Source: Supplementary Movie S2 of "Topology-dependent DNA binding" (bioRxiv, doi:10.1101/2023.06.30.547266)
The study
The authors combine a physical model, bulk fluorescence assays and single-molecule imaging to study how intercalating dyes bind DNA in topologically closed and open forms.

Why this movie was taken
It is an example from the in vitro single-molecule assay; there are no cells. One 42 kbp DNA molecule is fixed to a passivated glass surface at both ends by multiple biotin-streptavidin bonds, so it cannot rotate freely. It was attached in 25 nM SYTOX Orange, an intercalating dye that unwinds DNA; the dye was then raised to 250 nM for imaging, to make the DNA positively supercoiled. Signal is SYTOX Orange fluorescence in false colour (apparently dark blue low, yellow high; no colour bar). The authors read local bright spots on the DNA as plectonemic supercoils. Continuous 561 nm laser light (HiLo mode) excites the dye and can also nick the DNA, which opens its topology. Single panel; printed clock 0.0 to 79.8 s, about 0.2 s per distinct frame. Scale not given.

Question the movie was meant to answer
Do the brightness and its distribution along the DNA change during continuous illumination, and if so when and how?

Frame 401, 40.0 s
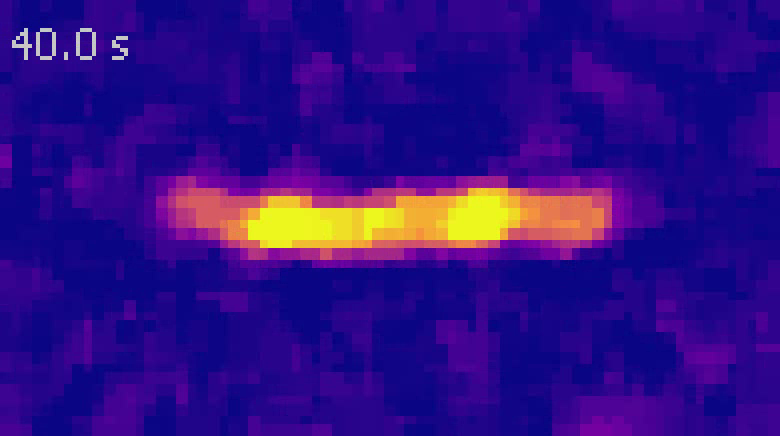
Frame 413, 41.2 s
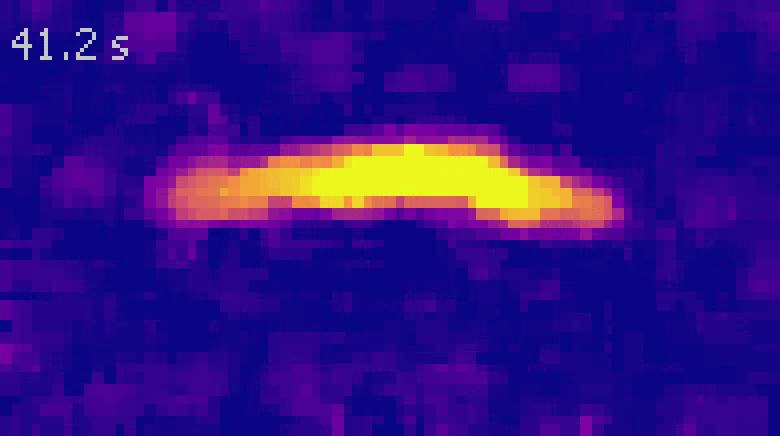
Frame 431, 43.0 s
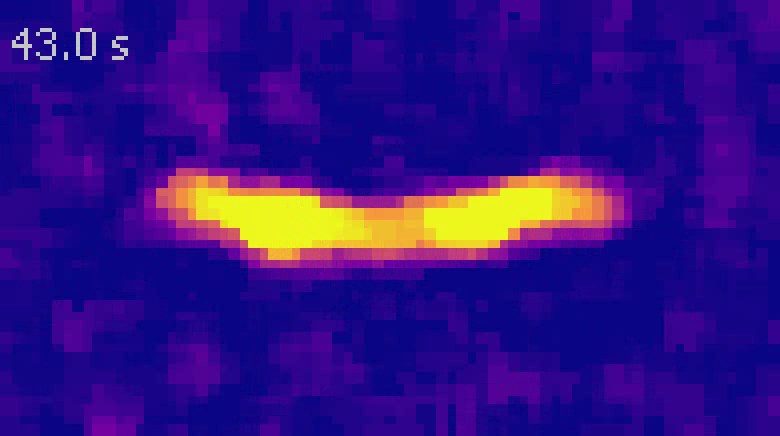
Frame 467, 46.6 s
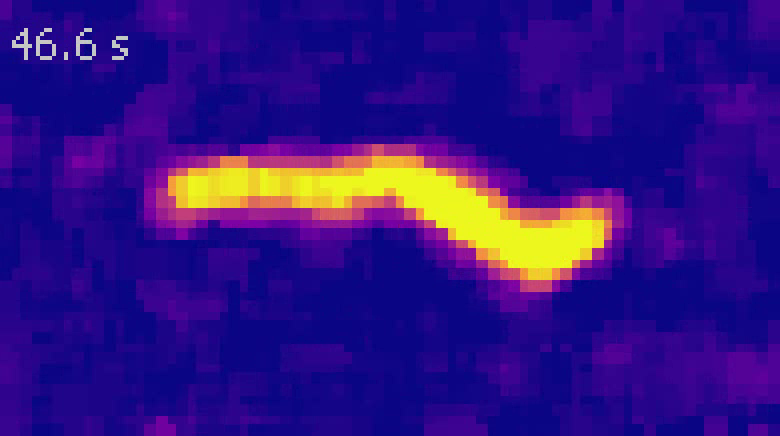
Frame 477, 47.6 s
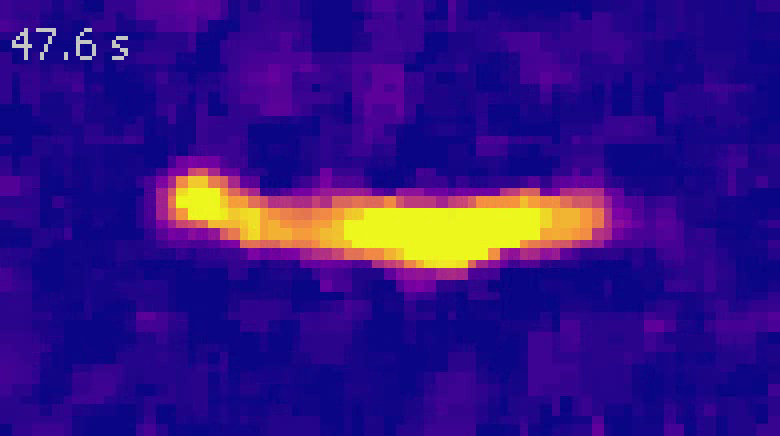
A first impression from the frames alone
Bright spots disperse up to 0.8 s before a step-like rise in staining, a lag then a jump instead of a simple uptake curve. Seen: the last strong spot, at 38.8 s, is gone by 39.0 s. The summed signal stays only about 10% above its earlier level until 39.6 s, then averages about a third above it at 39.8 and 40.0 s. Established: dye uptake that starts at torsional release and follows first-order kinetics should be fastest at the beginning. Inference: a lag followed by a jump could mean that release has two stages, that swivelling is hindered at first, or that the nick came only near 39.7 s and the earlier dispersal was an ordinary excursion. Dispersed spells before the nick lasted up to 0.6 s, so one event cannot decide.

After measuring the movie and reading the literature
Spots fade before brightening; gradual uptake may suffice
In one of one overwound DNA molecules available, the bright spots fade roughly half a second before most of the brightening, but gradual dye uptake after a single break fits the brightness about as well as a pause and a jump.

The test that would settle this, many positively supercoiled events aligned on spot loss, cannot be run: there is one such molecule and one event.

DNA held at both ends cannot unwind, so overwinding coils it into plectonemes, seen as bright spots, and limits dye uptake. A nick frees it: spots vanish and more dye enters. The first reader saw spots vanish up to 0.8 s before a step-like rise and asked whether release has two stages.

The order of events is real in this molecule. Spot measures change at 38.8-39.2 s and the signal changes at 39.8 s. The summed signal is 1.06-1.20 of its earlier level from 39.0 to 39.6 s, then 1.48 and 1.31. Whether the shoulder is flat is unclear. It is higher than any earlier four-frame mean, but part of that is colour-scale clipping; corrected, it is 1.065.

A gradual curve does most of the work. One exponential, the form the paper uses, starts at 38.2-39.2 s with k of 0.47-1.11 per s, overlapping spot loss. A step plus slow rise ties; a flat shoulder then exponential is slightly worse. With the start at 38.95 s, a contrast like the one seen occurs in 7-8% of simulations. At the best fit it is 4% at this place, but 27% at any of eight nearby places, and this place was picked because it stood out.

Several results go against me. The fitted rate is below the paper's mean of 1.92 per s; at that rate, release before 39.0 s would make frames this dim very rare (0.25%). Some 5 of 22 published traces are this slow. The sideways wobble of the freed DNA rises only at 40.2 s, which suits a later nick. The best-fit start precedes the compact frame at 38.8 s. A nick near 39.3-39.7 s after an ordinary dispersed spell is therefore a serious rival; such spells reached 1.4 s but are uncommon. Brightness alone cannot tell a late nick from a true lag.

Movie S1, of opposite sign, shows no dispersed plateau before its fall: 0 of 1, a weak test.

The paper already has the framework: spots vanish in about 80 ms, dye exchange takes about half a second and is rate-limiting, and Fig. 6G shows a more dispersed, still dim molecule at the nick. The published version says the same. No lag was found in print, and this event does not establish one. The nick and the mechanism are untested.

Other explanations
(a) Nick at about 39.3-39.7 s, after an ordinary dispersed spell. For: earlier spells up to 1.4 s; at k near 2 the start is 39.3 s, or 39.65 s corrected; wobble changes at 40.2 s. Against: a start at 39.6 s is 5.6 raw and 4.2 corrected units worse than the best unless a slow phase is added; spells this dispersed are only 1-2% of windows. About 30%.
(b) Two-stage release or hindered swivelling. For: the corrected shoulder looks flat, the jump is large, wobble rises late. Against: a flat shoulder then exponential is 2.6 and 4.0 units worse (coarse grid). Brightness alone cannot separate (b) from (a), since both mean a late start; only the spots differ. In the paper's 20 ms example (Fig. 6E) the gap between last spot and bright staining is about 0.2-0.3 s, read by eye, with the background already lifting. About 12%.
(c) Display clipping alone. It explains part of the shoulder, but saturated area rises fourfold later and hides signal, so the rise is real. About 3%.

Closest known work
Nearest: PMC10783501 (passages opened), the published version: same assay, spot loss over >= 80 ms, exponential dye exchange, dye binding rate-limiting. Left over: the spot-loss and intensity times of this one molecule, which are a reading of its movie, not a new effect.
PMC6301789 (passages opened): plectoneme spots vanish on photo-nicking; no timing against dye uptake in the passages read.
PMC13365190 (passages opened): SYTOX Orange on 18-kb DNA, intensity aligned to photo-nicking for 22 negatively supercoiled molecules, 200 ms exposure; opposite sign, no lag in the passages read.
PMC4557362 (not opened, abstract only): force-dependent intercalation kinetics of SYTOX Orange.

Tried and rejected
Repeated frames: none between kept frames (smallest difference 10). Background drift: 8.2 before, 7.9 after. Clipping corrected with a censored Gaussian per column; this makes the plateau noisier (SD 0.18 against 0.12). Fits: single exponential, step plus slow, flat shoulder, simulations.
My first draft called wobble too noisy to time and used the 39.4 s spot against the reader; a check timed wobble at 40.2 s and showed that spot is not diagnostic, so both were changed. The first Movie S1 change point hit the movie's edge and was redone. The S1 exponential fit started at the edge of its search range (40.6 s) and is not used. Five searches found no report of a lag.

